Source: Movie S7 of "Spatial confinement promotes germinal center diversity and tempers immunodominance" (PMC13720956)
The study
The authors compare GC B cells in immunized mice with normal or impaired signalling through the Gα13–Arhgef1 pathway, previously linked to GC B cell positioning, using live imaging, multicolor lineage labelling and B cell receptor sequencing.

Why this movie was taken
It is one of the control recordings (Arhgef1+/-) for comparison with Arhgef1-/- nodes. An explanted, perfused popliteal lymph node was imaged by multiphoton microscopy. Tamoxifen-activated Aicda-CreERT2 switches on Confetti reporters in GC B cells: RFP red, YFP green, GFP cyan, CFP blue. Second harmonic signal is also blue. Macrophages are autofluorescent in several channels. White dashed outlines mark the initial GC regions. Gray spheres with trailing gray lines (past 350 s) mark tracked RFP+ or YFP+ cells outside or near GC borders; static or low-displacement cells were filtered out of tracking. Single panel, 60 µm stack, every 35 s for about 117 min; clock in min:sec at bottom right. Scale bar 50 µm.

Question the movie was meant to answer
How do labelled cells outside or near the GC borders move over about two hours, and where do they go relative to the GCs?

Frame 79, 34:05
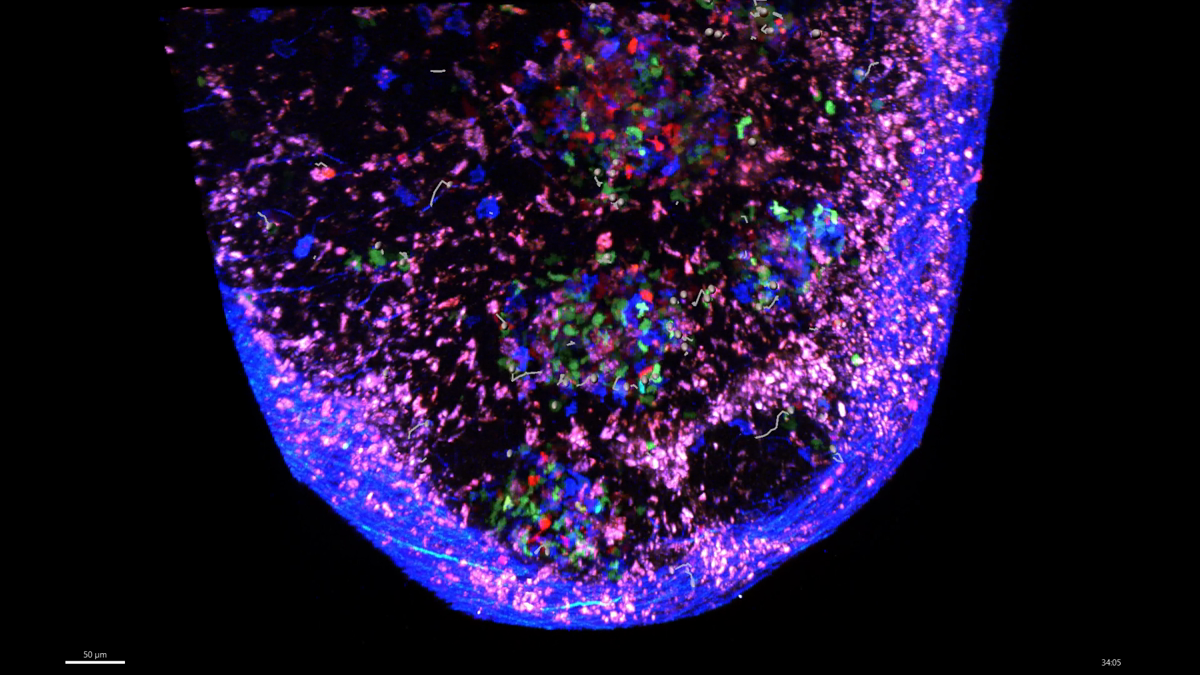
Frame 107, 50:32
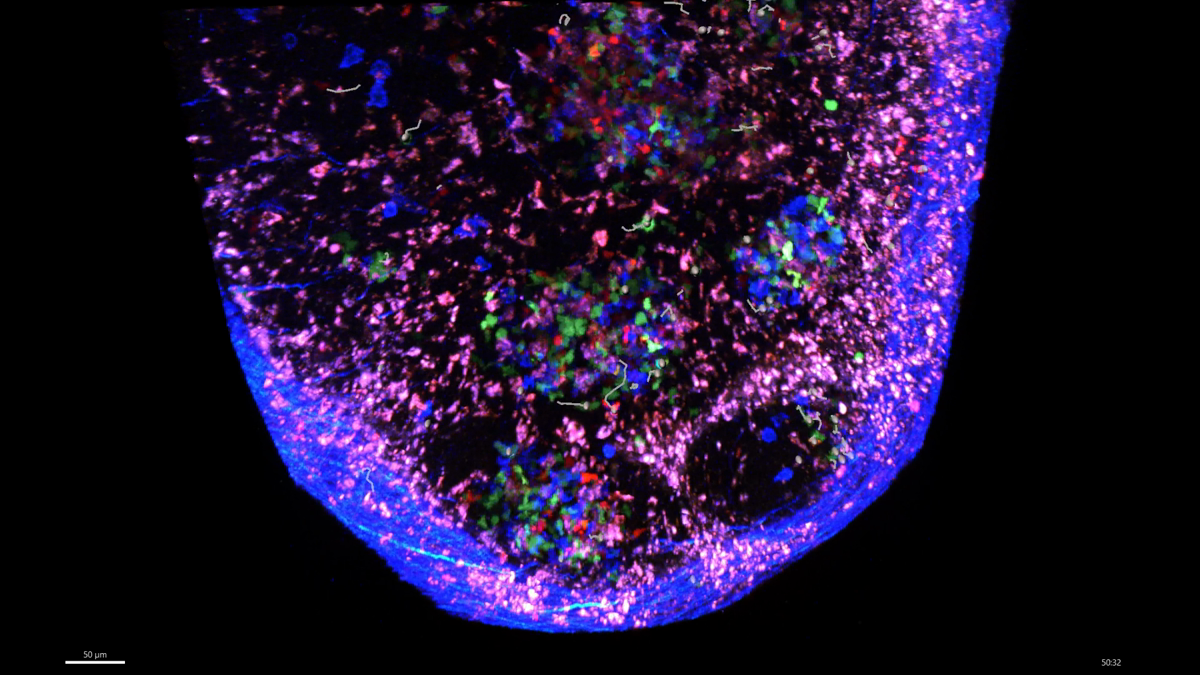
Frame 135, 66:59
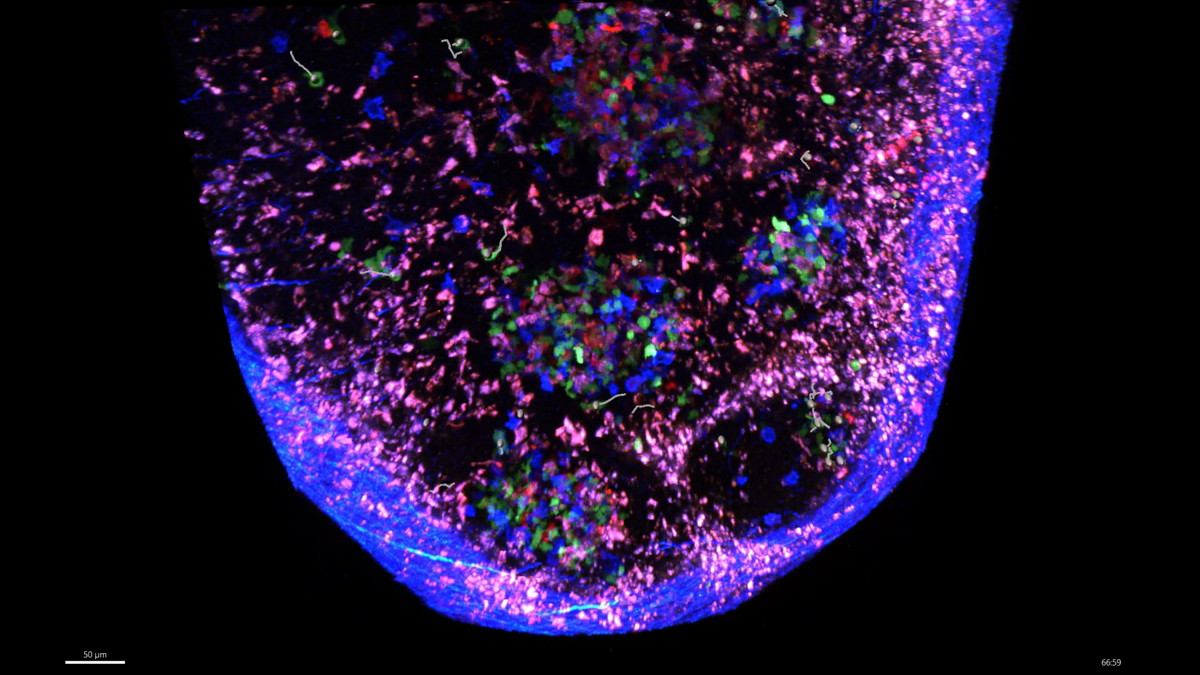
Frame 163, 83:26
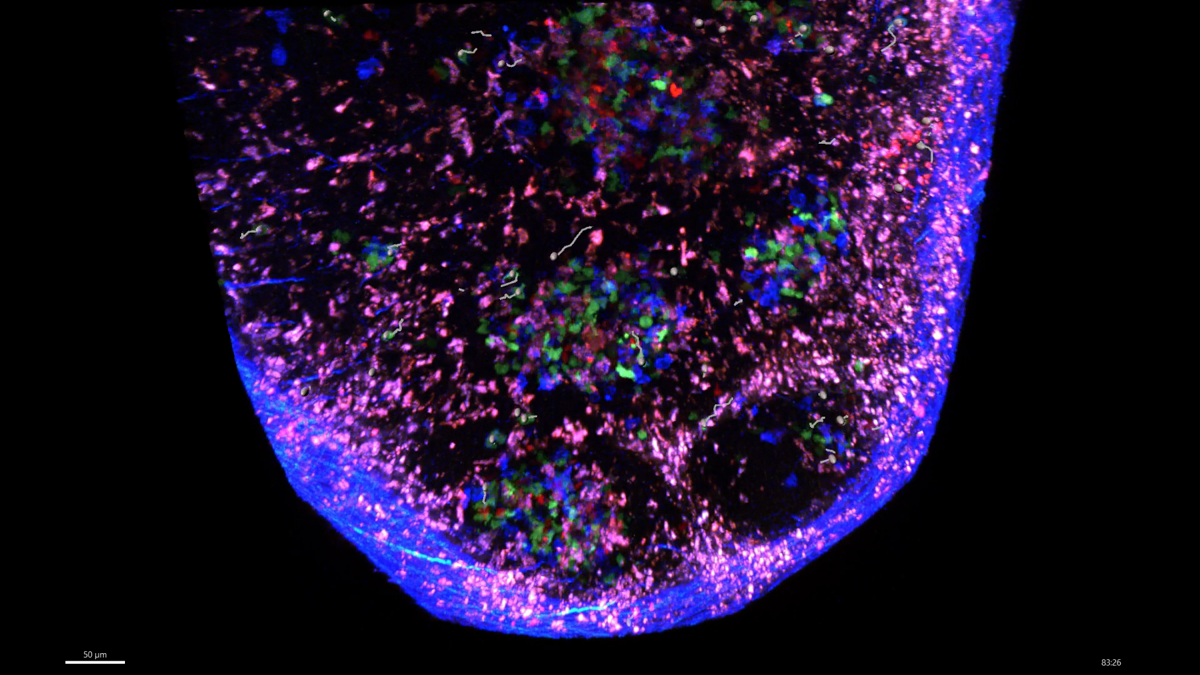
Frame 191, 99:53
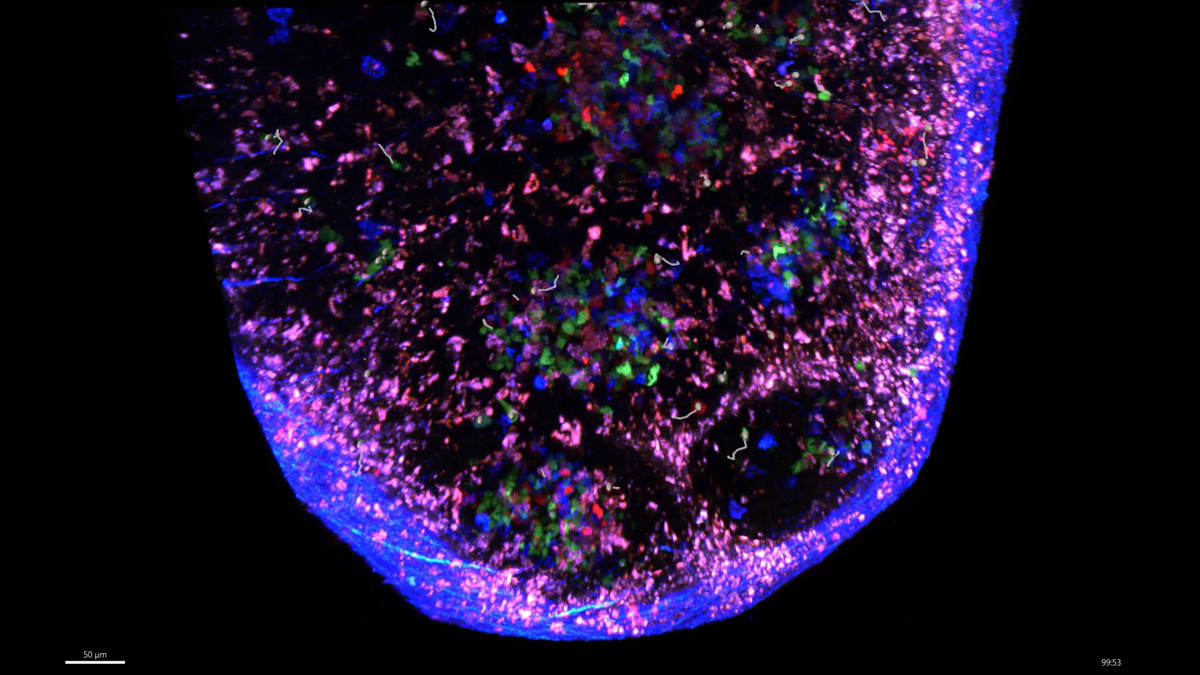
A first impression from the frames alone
A small mixed-reporter cell group persists where no GC was outlined, and its cells stay local. Seen: as the overlying collagen signal clears, a compact group of YFP+ and CFP+ cells becomes visible at one corner of the pocket. It remains there for over an hour. Its tracks are short and tangled (most clearly frames 88-162), while the rest of the pocket stays almost empty of labelled cells. Known: GC B cells cluster in follicles and search locally. Inference: this may be a very small or nascent GC, the upper edge of a deeper GC, or a memory B cell niche. If it is a real small GC, some cells scored as 'outside' are actually confined in an unrecognized cluster.

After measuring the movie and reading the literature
An unoutlined small B-cell cluster comes into view
In one control lymph node, a small group of differently coloured activated B cells sits at the rim where no germinal centre was outlined; it is most simply a small or only partly imaged germinal centre, which no stain or depth data confirm, and its cells do not move measurably differently from other tracked cells.

Germinal centres (GCs) in this node were outlined once, at time zero. Did the outlines miss one? A stain or unprojected depth data would be needed to say so, and neither exists here.

Seen: in one corner of a dark, macrophage-ringed pocket, a mixed YFP/CFP group with a few RFP+ cells becomes readable around frames 86-100 and lasts to frame 219. YFP-like area in its box rises from 0 to 3.1%, while the rest of the pocket stays at or below 0.5% and outlined GCs give roughly 4-10%. The group is sparse: about three separable YFP patches per late frame by strict counting, perhaps a dozen coloured profiles by eye. Two other unoutlined areas score higher, one of them a handful of cells.

Two parts of the first reading fail. Confinement is not distinctive: 19 cluster tracks match 80 others in speed, displacement and excursion radius, with a non-significant trend to lower straightness (0.21 vs 0.37, P=0.12). The tie to clearing collagen is only two shared trends: r = -0.86 raw, -0.02 after detrending.

Why it appears is inferred. The node section widens and tissue shifts unevenly, by 6-43 pixels, so the volume sampled is changing. Cells do not gather: 11 of 20 tracks move inward, median 0.3 µm, and none crosses the box edge, although tracks last only about 9 minutes. YFP brightness in the cluster rises early while it falls in the tip GC, on few patches. Together this favours an existing group coming into view.

A small compact cluster occurs in 2 of 4 other control movies. S14 has one with 16% coloured area, against 25-40% in a large GC and 0.9% between, though that movie has no outlines; in S9 the authors outlined theirs. S8 and S13 show none clearly.

The most likely explanation, about 65%, is a small GC or the edge of a deeper one. The paper identifies GCs as tight clusters of labelled cells, and the S7 outlines are explicitly initial. A loose memory-like group near the subcapsular sinus (about 20%) is the main rival: such cells are known there (PMC9072412), while subcapsular proliferative foci belong to recall responses (PMC6105623).

If it is a GC, some YFP tracks drawn as 'outside' in S7 belong inside one. Published counts used only RFP, scarce in this group, so the effect should be small. No source passage read mentions the cluster; no figure could be opened, so Extended Data Figure 2A remains unchecked.

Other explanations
1) Loose group of GC-derived memory-like cells or plasmablasts under the subcapsular macrophages (about 20%). For: rim site, sparse, ordinary motility; GC-derived cells move between GC and subcapsular sinus in primary responses (PMC9072412). Against: mixed-colour group persists over an hour at one corner. Subcapsular proliferative foci are described for recall responses (PMC6105623). 
2) Chance gathering of dispersed labelled cells (about 10%). For: two other unoutlined areas score as high and only about 3 YFP patches are separable. Against: persistence, more cells by eye, rest of pocket near empty. 
3) Nascent GC or cells gathering during the movie (about 4%). For: labelled area rises. Against: 11 of 20 tracks inward, median change -0.3 µm, no edge crossings; short tracks limit this test. 
4) Autofluorescence or channel artefact (about 1%). Against: single-colour, shape-changing cells, unlike pink/white macrophages.

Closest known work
Nearest opened: PMC13720956 (source, passages): GCs as tight reporter clusters; no passage read reports an unoutlined one. PMC6105623 (opened, passages): subcapsular proliferative foci; same rim site, but recall responses, Bcl6-negative, no follicular dendritic cells, none of which can be tested here. PMC9072412 (opened, passages): GC-derived memory-like B cells shuttling between GC and subcapsular sinus in popliteal nodes after primary NP-CGG; same site and cell source, but about moving cells rather than a standing group. PMC6070335 (opened, passages): multicolour imaging of single GCs over days to weeks; GCs seeded by primary foci, GC loss rare; no unoutlined small GC in passages read. PMC12423407 (abstract only): whole-node light-sheet protocol that could settle identity and size. What is left as new: only the remark that one control movie contains a group its initial outlines did not include.

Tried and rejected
Collagen unmasking as shown cause: rejected, detrended coupling is null. Distinct confinement: not supported. Gathering during the movie: not supported, 11 of 20 tracks inward (one more track than a check because the colour filter sampled a single pixel). Pure z-drift: not assumed, macrophages also moved laterally and unevenly. A strict YFP mask missed dim and sphere-covered cells and was replaced. The first track comparison gave the same null as a check. CFP area and counts discarded because collagen shares the channel.

